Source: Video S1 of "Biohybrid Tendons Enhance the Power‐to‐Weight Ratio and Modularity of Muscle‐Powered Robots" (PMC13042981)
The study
The authors grow strips of skeletal muscle from mouse C2C12 myoblasts in a fibrin/Matrigel gel, bond an adhesive PVA:PAA hydrogel "tendon" with a polyurethane backing to each end, and mount this muscle-tendon unit (MTU) between two pins of a flexible plastic skeleton. They test how design choices affect its movement.

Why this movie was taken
It belongs to the tests of pre-stretch, set with an adjustable cam. The conditions are slack (0-20% stretch), taut (20-30%) and tensioned (30-45%). The cells express the light-gated channel ChR2[H134R] and are stimulated with 470 nm blue light, in this experiment at 1 Hz (20% duty cycle, 200 ms pulses). One pin is fixed and the other, on the compliant flexure (0.3 N/m), is free to move; which is which is not labelled. Colour video by phone through a stereoscope under overhead light; colours are not a fluorescent readout. The pin diameter is given as 1 mm. No clock or condition labels are visible in the first and last frames; the first is bowed and the last straighter, so conditions probably follow one another.

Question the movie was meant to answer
Does the degree of pre-stretch affect how far the pin moves when the muscle is stimulated?

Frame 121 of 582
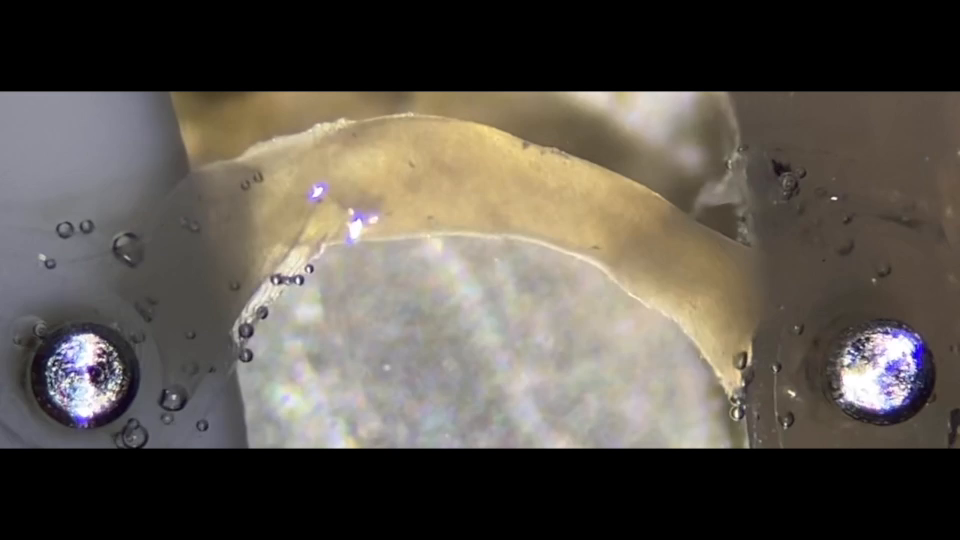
The strip arching between the two tendon sheets is engineered skeletal muscle: C2C12 myoblasts that, in this kind of culture, fuse into multinucleated myotubes held in a fibrin/Matrigel matrix. Blue light opens ChR2 in their membranes, and the inward cation current depolarises them. In skeletal myotubes this triggers calcium release from the sarcoplasmic reticulum, so myosin pulls on actin and the strip shortens. With 200 ms pulses at 1 Hz, the myotubes should have time to pump calcium back and relax between twitches. The hydrogel tendons, the translucent sheets around each pin, pass the force to the skeleton, where the compliant flexure lets one pin move.

The experiment asks how pre-stretch changes that transfer. Stretch removes slack from the muscle and tendons, and it may also shift filament overlap in the sarcomeres, which are not resolved here.

The title card names this condition slack (0-20% stretch), and the tissue agrees: the muscle bows well away from the straight line between the pins, so it is under little end-to-end tension. It also joins each tendon off to one side of its pin, so its pull will not act straight along the pin line. Early shortening would probably go into reshaping this arch before it loads the pin. A single frame cannot show whether the myotubes are twitching or at rest.

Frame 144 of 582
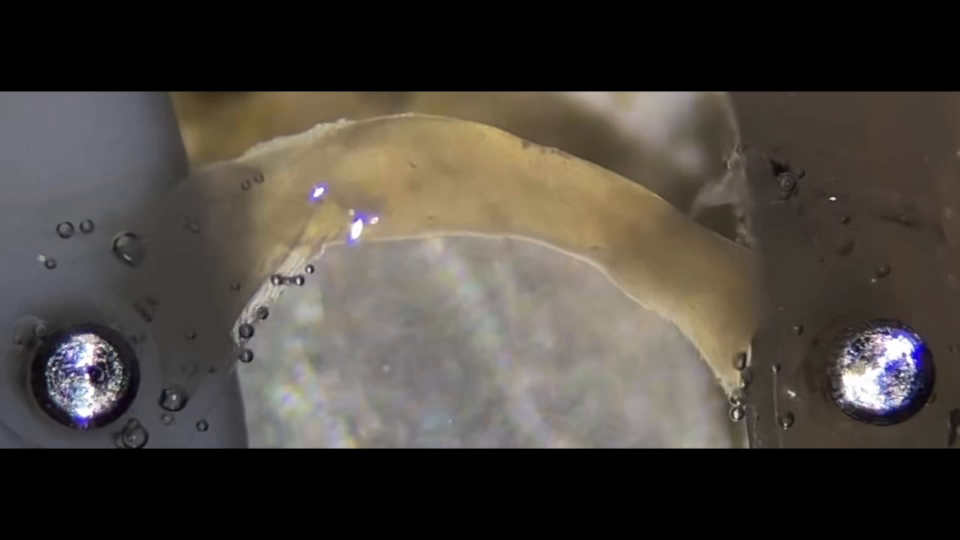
The muscle twitches to its first light pulse. As ChR2 depolarises the myotubes, the tendon sheet beside one pin is drawn toward the strip within about 70 ms, and the pull peaks 100-130 ms after the light comes on. That pin moves about 16 µm, while the opposite pin stays within 2 µm, so the mover is very probably the one on the flexure. Before the pulse nothing moved in the dark, as expected of resting myotubes.

The muscle shortens more than the pin shows. Tendon marks on the side where the arch joins it travel up to about 54 µm, marks at or beyond pin level only about 7-20 µm, and marks near mid-arch draw together by about 50 µm, a local shortening of 2-3%. The limb of the arch next to the moving tendon swings some 25 µm toward the line between the pins. Much of the contraction is therefore spent reshaping the arch and pivoting or shearing the soft tendon around the pin.

The pull begins to ease while the light is still on. By the current frame the pin is within about 3 µm of rest, while the tendon beside the muscle is still about 17 µm in.

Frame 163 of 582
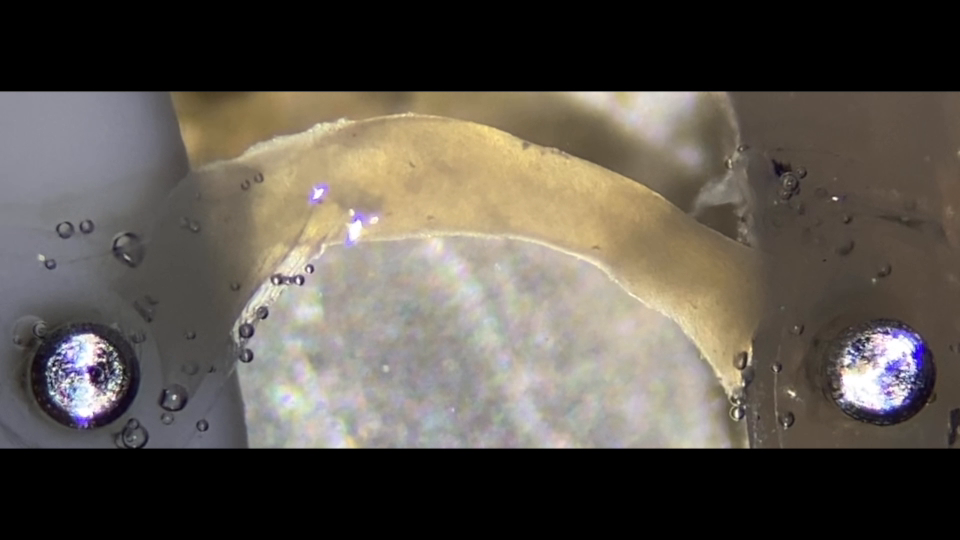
The muscle finishes relaxing from its first twitch and then rests. Tendon marks beside the arch slide back outward by about 17 µm over the next 0.2 s, the moving pin recovers its last few micrometres, and the arch limb swings back to its bowed shape. The opposite pin stays put. Everything then holds nearly still until the next pulse. The brightening of the view is the camera recovering from the flash.

The return is fastest at first and then tails off, as expected when myotubes pump calcium back and cross-bridges detach while the flexure and the stretched gel push the parts home. In skeletal muscle ChR2(H134R) current decays with a time constant near 20 ms (PMC4475236), so a tail this long belongs to the muscle and gel rather than to the channel. The pin settles before the tendon does, which suggests that the soft sheet and the floppy strip relax more slowly than the flexure. The resting bow returns, so one twitch leaves the arch slack.

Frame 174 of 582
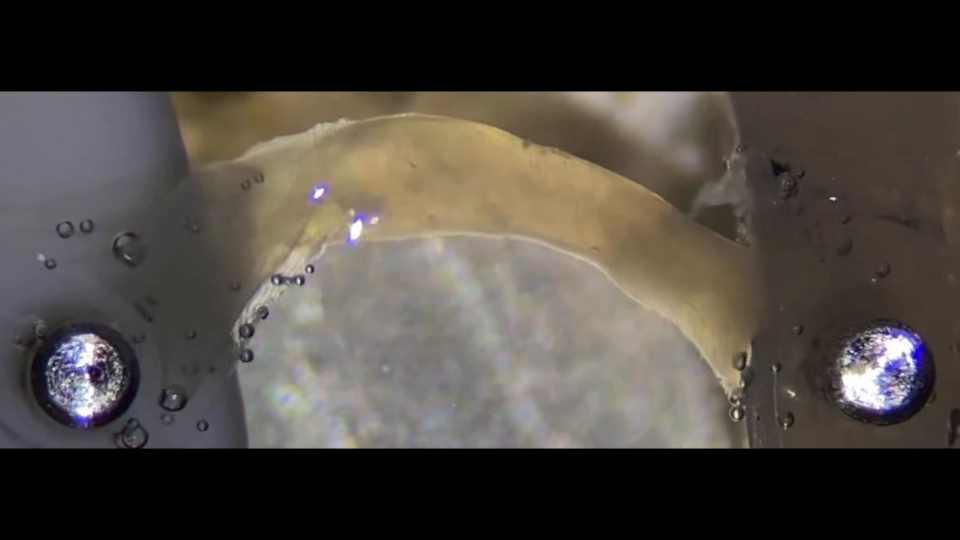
The muscle twitches again to the second pulse, almost exactly as before. The moving pin is pulled in by about 16 µm, peaking 100-130 ms after light onset, and tendon marks beside the arch move about 50 µm. The opposite pin does not move. Mid-arch marks draw together and the adjoining limb of the arch dips toward the pin line, so the shortening is in the muscle and not a shift of the image. By the current frame, about 100 ms after the light ends, most of the pin's movement has been reversed while the tendon still lags.

Two equal responses one second apart indicate that the myotubes reset their calcium between pulses, with neither summation nor early fatigue visible. The pull falls from its peak before the light goes off. Mouse soleus expressing ChR2 behaves similarly: continuous light gives an initial peak and then decline, and pulses beyond 50 ms add no twitch force (PMC4475236). The tendon's excursion is about three times the pin's, so loss in the bowed strip and pivoting sheet, rather than failed activation, limits the slack stroke.

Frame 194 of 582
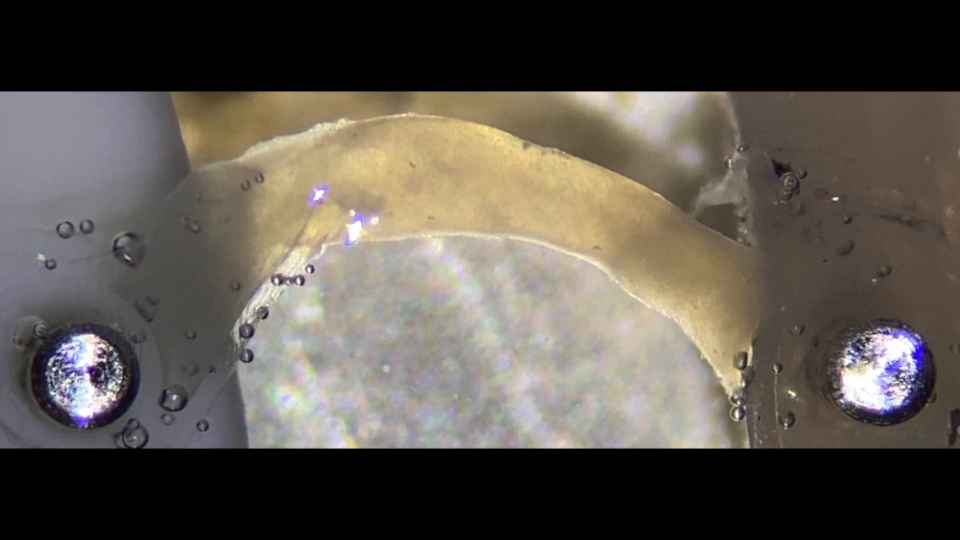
The muscle completes its second relaxation and sits at rest. Tendon marks beside the arch return outward by their remaining 15-20 µm in about 0.2 s, the pin is already home, and nothing then moves quickly before the next pulse. The gradual brightening early on is the camera's exposure recovering.

The quiet dark phase shows no spontaneous or late contraction, which fits myotubes that clear their calcium well within the second available, though calcium is not measured here. The pin returns to the same place each time. The tendon on the muscle side does not quite: its resting marks now lie roughly 9 µm farther from the strip than at the start. Mid-arch marks drift slightly the same way. This slow creep is opposite to a contraction building up, so it is probably passive settling of a loosely held strip and soft gel between twitches.

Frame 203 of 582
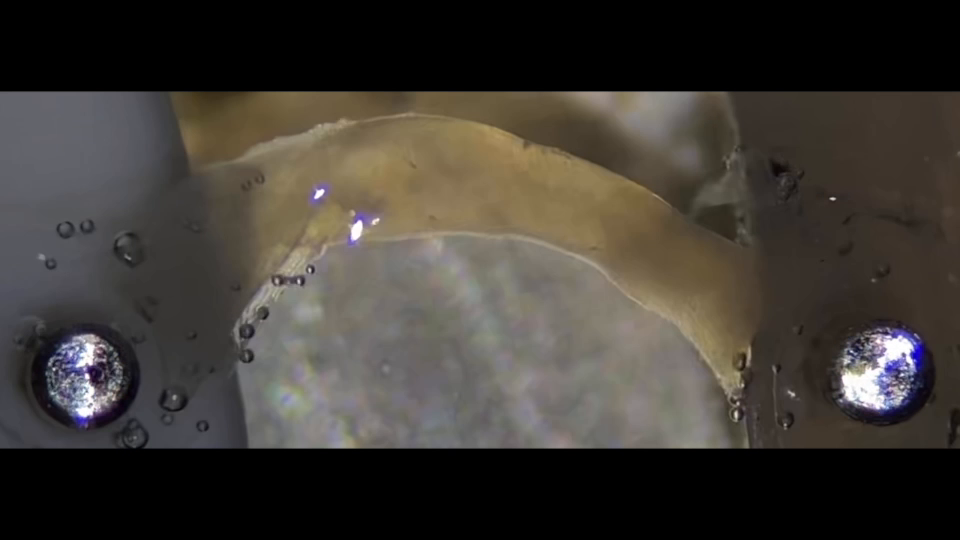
The muscle gives a third twitch that matches the first two. With the light on, the moving pin is drawn in by about 16 µm, 1.6% of its diameter, and the tendon marks beside the arch by about 54 µm. Both peak 100-130 ms after onset and start back before the light ends. By the current frame, about 70 ms into the dark, the pin still has about 6 µm to recover and the tendon some 25 µm. The opposite pin does not move, and the tendon marks near it shift inward by only about 5 µm.

This rise suits depolarisation, calcium release and cross-bridge force in cultured myotubes. The arch changes shape as it contracts: mid-arch marks converge by 2-3% and the limb beside the moving tendon drops toward the pin line. Shortening is thus plain in the tissue, while the tendon pivots or shears about the pin and hands on only about a third of its largest displacement. The unchanged stroke over three pulses shows no build-up or decline at 1 Hz.

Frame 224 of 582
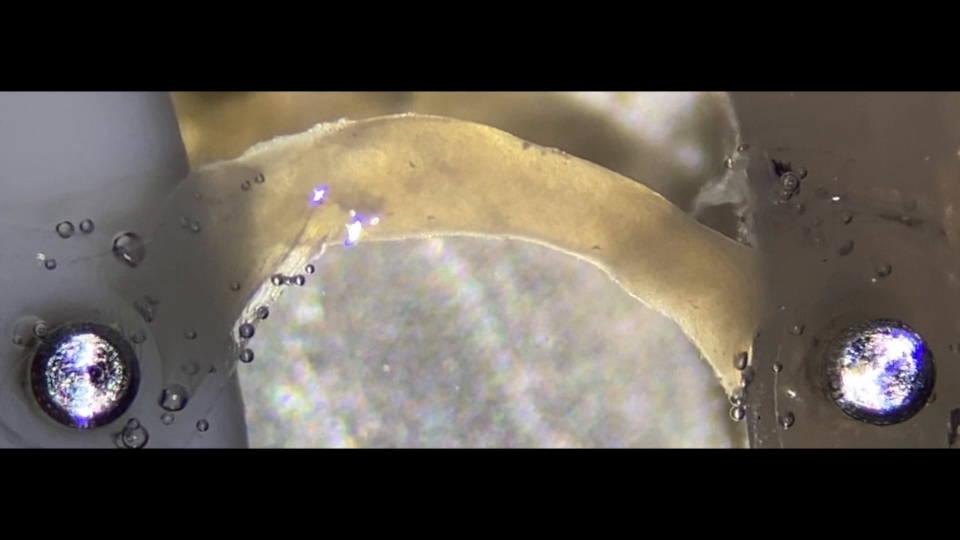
The muscle relaxes from its third twitch. Tendon marks beside the arch move back outward by the 25 µm or so that remained, and the pin by about 6 µm, nearly all within the first five frames, about 170 ms. The opposite pin stays put throughout. The arch limb rises back to its resting bow and the mid-arch marks separate again.

With pulses 30 frames apart at 1 Hz, recovery is essentially complete about 0.2-0.25 s after the light ends, leaving more than half the cycle at rest. That fits SERCA pumping calcium back into the sarcoplasmic reticulum and cross-bridges detaching while the flexure springs back, though none of these is measured here.

The pin regains its starting position within 2 µm. The muscle-side tendon keeps creeping slowly the other way, its resting marks now about 15 µm outward of their start. The gel and bowed strip are therefore probably still settling, without any residual contraction.

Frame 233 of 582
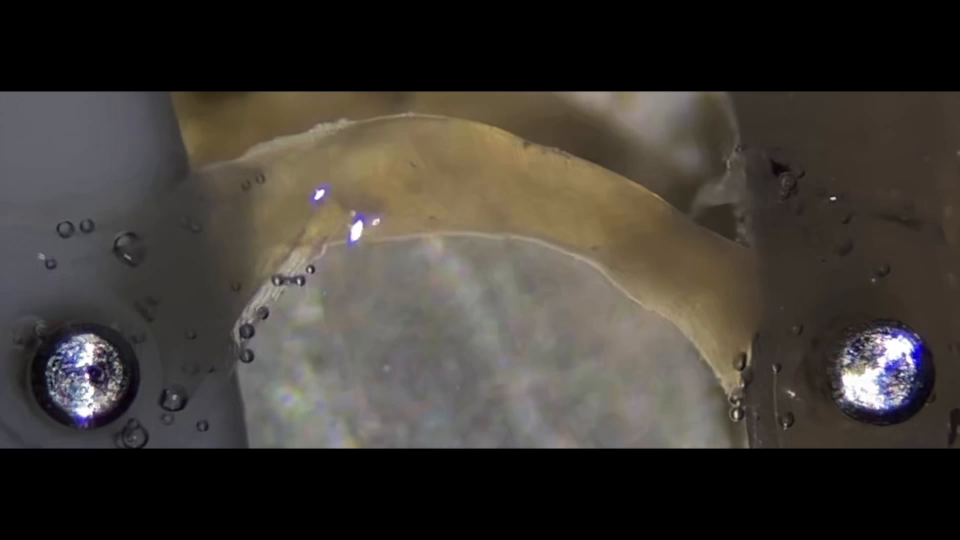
The muscle answers the fourth pulse with another full-sized twitch. The tendon sheet is still near rest in the first lit frame, moves clearly by about 70 ms, and peaks at 100-130 ms, when its marks beside the arch lie some 54 µm inward and the pin about 16 µm inward. The pull then declines while the light is still on. By the current frame, about 70 ms into the dark, roughly half the tendon shift and a third of the pin shift remain. The opposite pin holds still.

The pulse has no sustained plateau, so continued light does not hold the muscle contracted. Falling ChR2 current, refractory calcium release or fatigue-free calcium reuptake could each cause this, and the movie does not separate them. In mouse soleus, continuous light through the same channel also gives only a transient contraction (PMC4475236).

Mid-arch marks again converge while the outer limb swings toward the pin line, so the muscle shortens well but most of that shortening reshapes the bow.

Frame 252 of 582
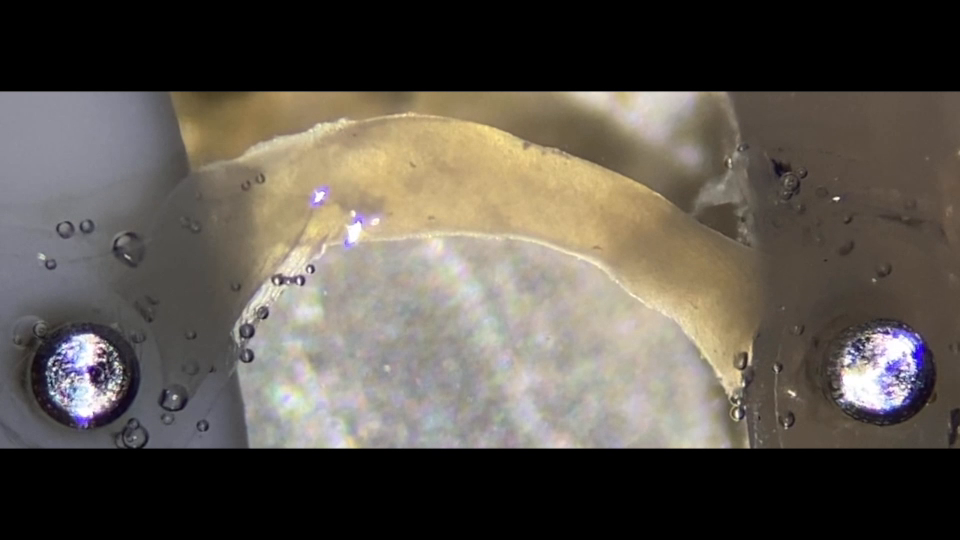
The muscle relaxes from its fourth twitch. Tendon marks beside the arch move outward by about 25 µm and the pin by about 6 µm, mostly within 200 ms of the light ending, and then hold. The opposite pin does not move. Displacement falls off with place: it is largest where the muscle joins the moving tendon, smaller at pin level, and in mid-arch it reverses, because marks on either side of the contracting middle move apart again. That pattern shows tissue lengthening and not a shift of the whole image.

The timing matches earlier relaxations and fits calcium reuptake and cross-bridge detachment, with the flexure's and gel's elastic recoil probably helping. The arch regains its bow and the pin its place, so no active tension accumulates between pulses. Slack, together with the off-line pull on the tendon, remains the best reason for the small pin stroke, since the muscle itself clearly shortens.

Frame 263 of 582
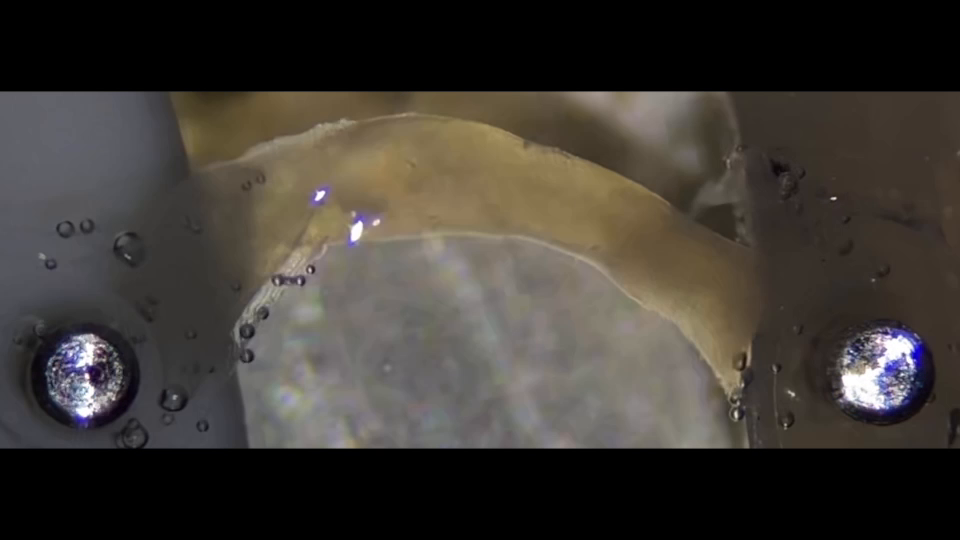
The muscle answers the fifth pulse with a fifth equal twitch, so it follows the light once per pulse. From near rest in the first lit frame, the moving pin is drawn in by about 16 µm and the tendon beside the arch by about 54 µm, peaking near 100-130 ms. By the current frame both are well on the way back, with about 9 µm and 25 µm left. The opposite pin stays still.

The steady stroke shows no fatigue or summation, as expected if the myotubes reset their calcium between pulses. At 0.3 N/m, 16 µm of pin travel needs only about 5 µN of extra force. Optogenetic myoblast actuators have reached about 300 µN (PMC12266124), so this flexure should hardly resist a healthy strip, and the stroke probably reports how much shortening gets through rather than peak force. Here most is lost: mid-arch marks close by 2-3%, the limb dips toward the pin line, and the tendon pivots or shears around the pin.

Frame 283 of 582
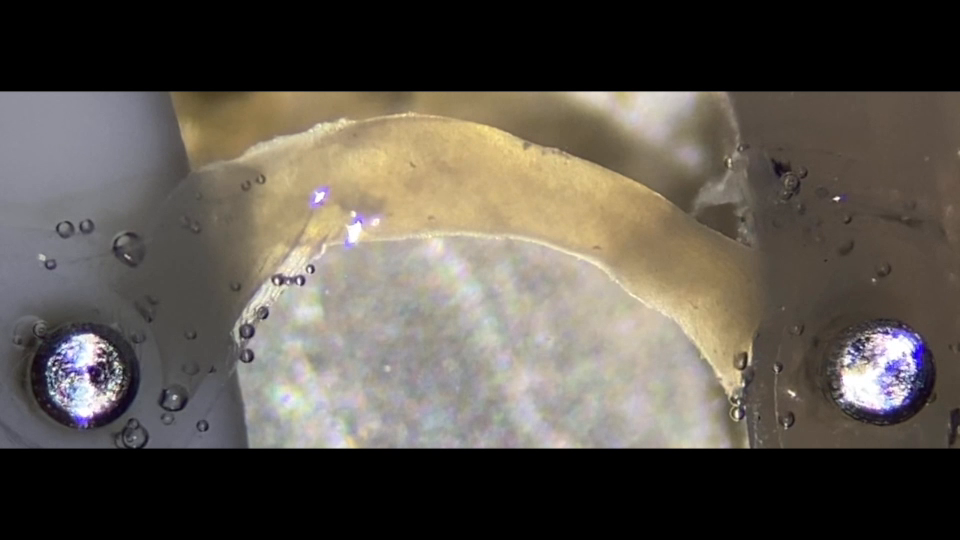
The muscle relaxes from its fifth twitch and then rests before the next pulse. The tendon beside the arch moves back outward by about 25 µm and the pin by its last 6-9 µm. Nearly all of this is done within about a quarter of a second, and the opposite pin stays put. The marks that had closed up in mid-arch return to their spacing.

The active stroke is reversible, and the pin comes home within about 3 µm every time. The soft parts do creep. Over five cycles the resting tendon marks beside the arch have moved about 20 µm away from the strip, and marks in mid-arch and near the fixed tendon about 8-9 µm in the same direction, while both pins stay where they were. A residual contraction would pull the moving tendon the other way, so this is probably passive settling of the loose strip and hydrogel. It fits a slack mount, in which the tissue can shift without loading the flexure.

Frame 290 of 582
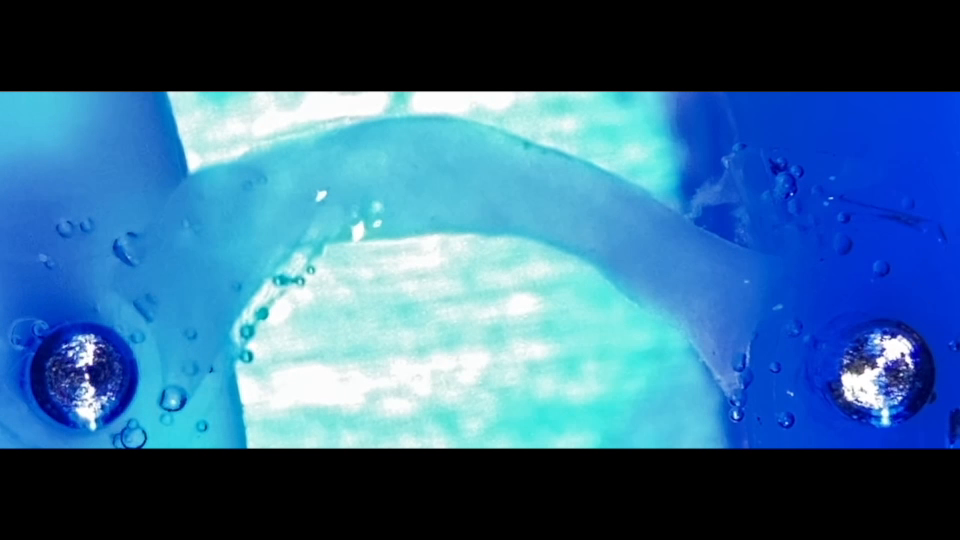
The muscle gives a sixth consecutive twitch of the same size. The tendon is near rest in the first lit frame, is clearly drawn in by about 70 ms, and peaks 100-130 ms after onset with the pin about 16 µm and the muscle-side tendon about 55 µm inward. By the current frame, still lit about 170 ms after onset, the pin has already slipped back to about 12-13 µm. Relaxation has thus begun under the light, so ChR2 is not holding the myotubes in a steady contraction. The opposite pin stays still.

The pin does follow its tendon, but by only about a third of the tendon's largest shift. Marks on the muscle side move most, and those level with the pin or beyond it move about as much as the pin or less, so the soft sheet probably pivots or shears around the pin under a pull that arrives off its axis. With mid-arch marks converging and the limb dipping toward the pin line, the contraction itself is evident. Poor transmission through the slack geometry is the likelier limit on the stroke.

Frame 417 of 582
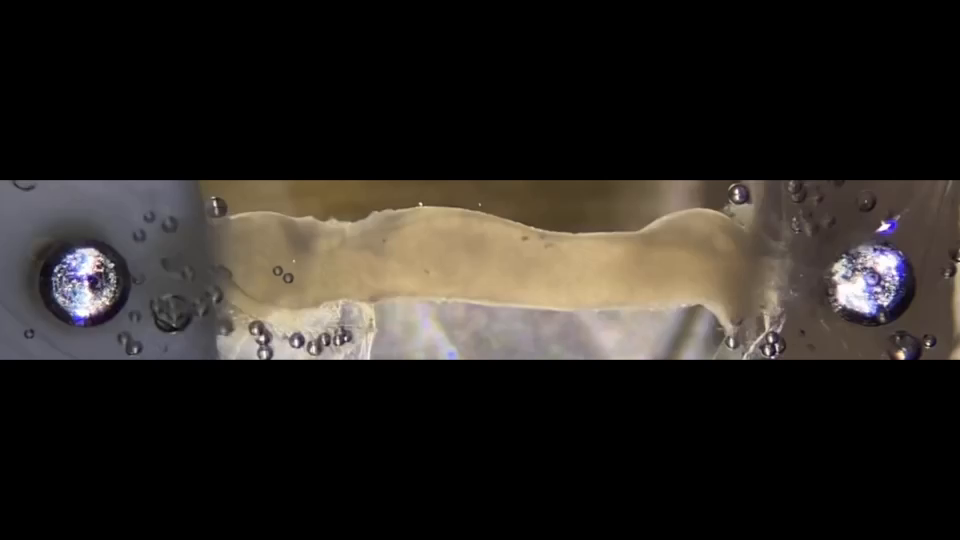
The muscle is now in the taut condition (20-30% stretch), as the title card states, and it rests without blue light. The slack recording ended while its sixth twitch was relaxing, with the pin nearly home. Here the strip runs almost straight between the tendons instead of arching. Scaled to the pin diameter, the pins sit about 20% farther apart, near 8.8 mm versus 7.4 mm. This is a new recording, possibly of a different strip, so the straightening reflects remounting or cam adjustment, not contraction.

Alignment with the pins means that myotube shortening should pull more directly on the tendons rather than first reshaping a bow. Stretch may also improve filament overlap in the sarcomeres, but that is a guess. The upper edge still undulates, with a narrower stretch beside a bulge near one tendon, perhaps from uneven gel compaction or some remaining slack.

In the slack strip the pin moved about 16 µm although its tendon moved up to about 54 µm. If lost motion was the limit, pin and tendon should now move nearly together and the pin farther.

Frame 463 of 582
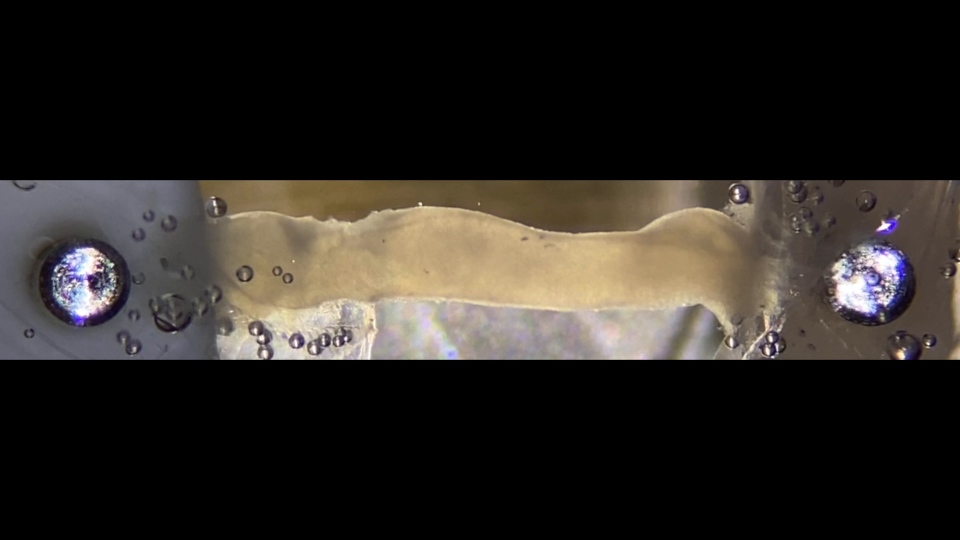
The taut muscle answers a light pulse with a twitch that moves the pin by about 29 µm, nearly twice the slack stroke. The pull is just visible one frame after onset, peaks at about 100 ms, and has fallen by roughly 40% before the light ends. The opposite pin moves less than 2 µm. Within about a quarter of a second of darkness the pin is back within 2-3 µm of rest.

Pin and tendon now move almost as one. Most tendon marks travel about 30 µm and only those beside the muscle reach about 40 µm, against a threefold mismatch when the strip was bowed. The straight strip therefore passes most of its end displacement to the pin, as expected if slack had been absorbing it. The remaining bends still give: the middle of the strip slips sideways by 15-20 µm and the end near the moving tendon about 10 µm the other way.

Lengthwise, mid-strip marks hardly move while the end is drawn in, so shortening is concentrated in the part nearest the moving pin. At 0.3 N/m the stroke needs only about 9 µN.

